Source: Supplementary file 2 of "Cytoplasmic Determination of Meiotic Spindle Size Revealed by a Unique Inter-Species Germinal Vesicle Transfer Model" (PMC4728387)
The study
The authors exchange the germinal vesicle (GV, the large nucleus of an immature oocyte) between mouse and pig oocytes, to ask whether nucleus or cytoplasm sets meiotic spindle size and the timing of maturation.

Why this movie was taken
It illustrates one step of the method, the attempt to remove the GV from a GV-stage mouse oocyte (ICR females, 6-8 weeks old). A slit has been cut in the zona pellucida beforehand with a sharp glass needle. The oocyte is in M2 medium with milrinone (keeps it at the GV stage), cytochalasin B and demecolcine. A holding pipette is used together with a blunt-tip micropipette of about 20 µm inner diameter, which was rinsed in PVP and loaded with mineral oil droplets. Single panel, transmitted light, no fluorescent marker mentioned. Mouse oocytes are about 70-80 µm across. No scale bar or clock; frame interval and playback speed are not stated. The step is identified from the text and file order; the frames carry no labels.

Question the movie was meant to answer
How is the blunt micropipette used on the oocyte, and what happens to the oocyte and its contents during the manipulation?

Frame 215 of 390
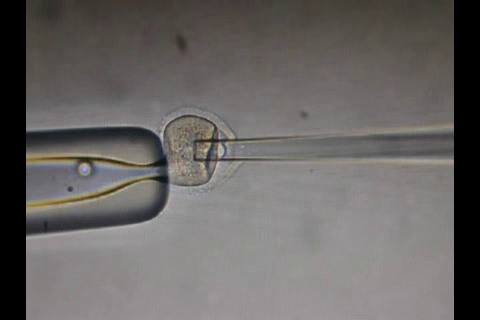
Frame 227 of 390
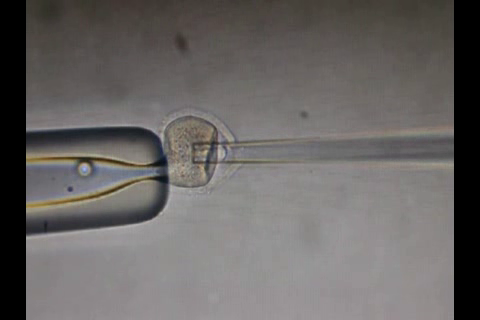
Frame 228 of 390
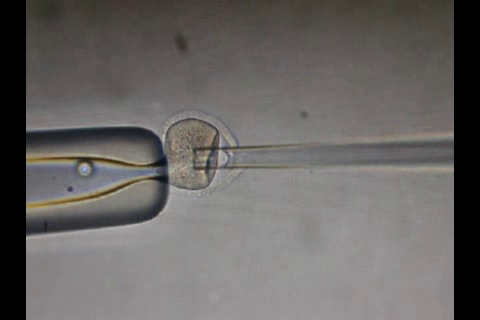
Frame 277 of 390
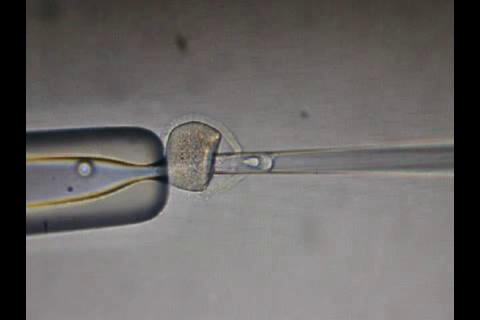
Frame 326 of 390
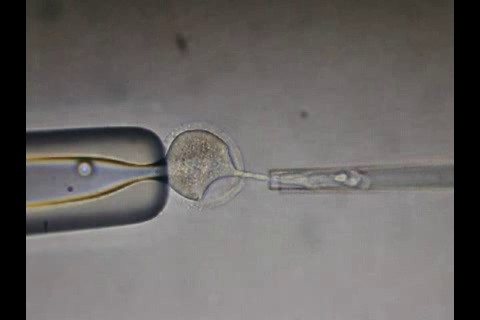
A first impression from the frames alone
The presumed nucleolus is drawn into a teardrop and keeps that shape after column growth stops. Seen: a bright body comes from the cell side, looks disc-like, then becomes a teardrop by about 267-277. It is still tapered at 301-334, although the column has stopped lengthening. Established: the nucleolus of a fully grown mouse oocyte is normally a compact sphere. Inference: if this is the nucleolus, it deforms in a bore wider than itself and recovers slowly, so it may be viscous or anchored to stretched chromatin or nuclear envelope at its tapered end. A paler round spot in the expelled piece near 356 may show later recovery, but it is blurred. Light bent by the curved front and glass could create the taper.

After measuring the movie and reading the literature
Bright body in sucked-out egg nucleus looks teardrop-shaped
In one mouse egg whose nucleus was sucked into a glass pipette, a bright body that is probably the nucleolus looked like a teardrop, and its faint tail became shorter and blunter once the pulled-in column stopped growing, though a focus change could explain part of that.

The teardrop was seen in one of one nuclear removals, and in none of one comparison: a released mouse nucleus sucked into a similar pipette in File 4. The decisive tests, a labelled nucleolus and a solid bead in the same glass, cannot be done on these files. A possible test, blurring early frames to match later ones, was not run.

As the nucleus is drawn into the pipette, a bright body travels 15.6-16.6 px behind the front of the clear column. From about frame 260 it has a blunt end facing the front and a fine tail pointing to the cell. Its aspect ratio is 1.95-2.56 over three thresholds for frames 268-301.

It does not simply keep that shape. The column stops lengthening at about 301-304. By 334 the aspect ratio is 1.70-1.77, length has fallen from 14.0 to 11.1 px, and the tail has widened relative to the head, 0.39 to 0.63. Much of the length loss came before the column stopped, and the ratio rose again at 301. Several measurements go against real shortening: the bright head keeps its half-maximum length, the optical control varied too much to use, and sharpness fell. After expulsion the body measures 2.04-2.43, then 1.06-1.27, then 1.42-1.68, so recovery is undecided. A round start is not proved either.

In File 4 the body is round in the glass, 1.02-1.21, later 1.20-1.50. Glass and a curved front therefore need not make a teardrop, but pipette and focus differ. Free nuclei there contain round inclusions, and whole oocytes in File 1 a round nucleolus. I infer that the body is the nucleolus; nothing is labelled.

My best reading, at about even odds, is that removal from the intact cell stretches the nuclear contents and draws the nucleolus out. A round nucleolus with a trailing bright strand is the main rival and fits the constant head. Viscosity and anchorage are untested.

The passages of the paper that I read do not mention nucleolar shape; its supplement holds captions, and Figure 1 draws only a small spot in an elliptical nucleus. The nearest known result is suction of frog oocyte nucleoli, which flow, one component relaxing slowly; nucleoli also deform in squeezed cancer cells. What remains is one possible mouse case of a known kind.

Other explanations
1. Round or oval nucleolus plus a trailing bright strand of chromatin or nucleoplasm, unresolved here (about 25%). For: only the dim tail changes, the head keeps its half-maximum length. Against: smooth outline with continuous dark rim. Needs a DNA label; untested.
2. Optical taper, or apparent shortening by focus (about 15% for the taper). For: rounded ends shine by themselves (expelled piece); control and sharpness vary. Against: a glass cylinder should not make a front-back taper (inference); File 4 gives a round image behind a similar cap, though pipette, focus and contrast differ and n is 1.
3. Two touching nucleoli in line, fusing (about 5%). For: the spot in the cell at 98-122 can look double. Against: low contrast, no notch in the teardrop.
4. Not a nucleolus but a bleb or fluid pocket (about 5%). For: an earlier clear bleb at 52-112 is also bright. Against: the body lies inside the column and resembles that in File 4.

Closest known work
Nearest: PMC12146704 (opened, passages). Xenopus oocyte nucleoli aspirated in a micropipette behave as fluids; the granular component rounds in under 60 s, the dense fibrillar component keeps a cylinder over 200 s. Same: suction deforms a nucleolus and shape recovers slowly. Differs: frog, direct aspiration in a narrow pipette, labelled and timed. Left as new: only a possible indirect deformation of a mouse nucleolus during GV removal, in a bore wider than the body, in one unlabelled oocyte.
PMC11574006 (opened, passages; abstract): nucleoli deform and coalesce as nuclei pass 2 um channels. Same: indirect strain through the nucleus. Differs: cancer cells.
PMC9424315 (opened, passages): nucleoli of growing mouse oocytes described as large, spherical, liquid-like; no aspiration in the passages seen.
PMC4921027 (opened, passages): mouse nucleolus-like body is dense and contains lamins A/B; no mechanics in the passages seen.
PMC13144362 (abstract only): Ki-67 anchors chromatin and shapes the nucleolus.
PMC5767640 (opened by word search): GV transfer review; no match for nucleol, deform or shape.

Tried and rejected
First tracker and frames 262-270 of the second: rejected for merging with the cell edge or catching part of the body. Cap thickness as optical control: failed, too variable; the same run showed no shortening of the bright head. Recovery after expulsion: not accepted, values conflict (2.04-2.43, then 1.06-1.27, then 1.42-1.68). In-cell baseline shape: too low contrast. Exact-repeat check: none found. Ten literature searches listed no report of mouse nucleolar shape during GV aspiration. Not run: blurring early frames to late sharpness.

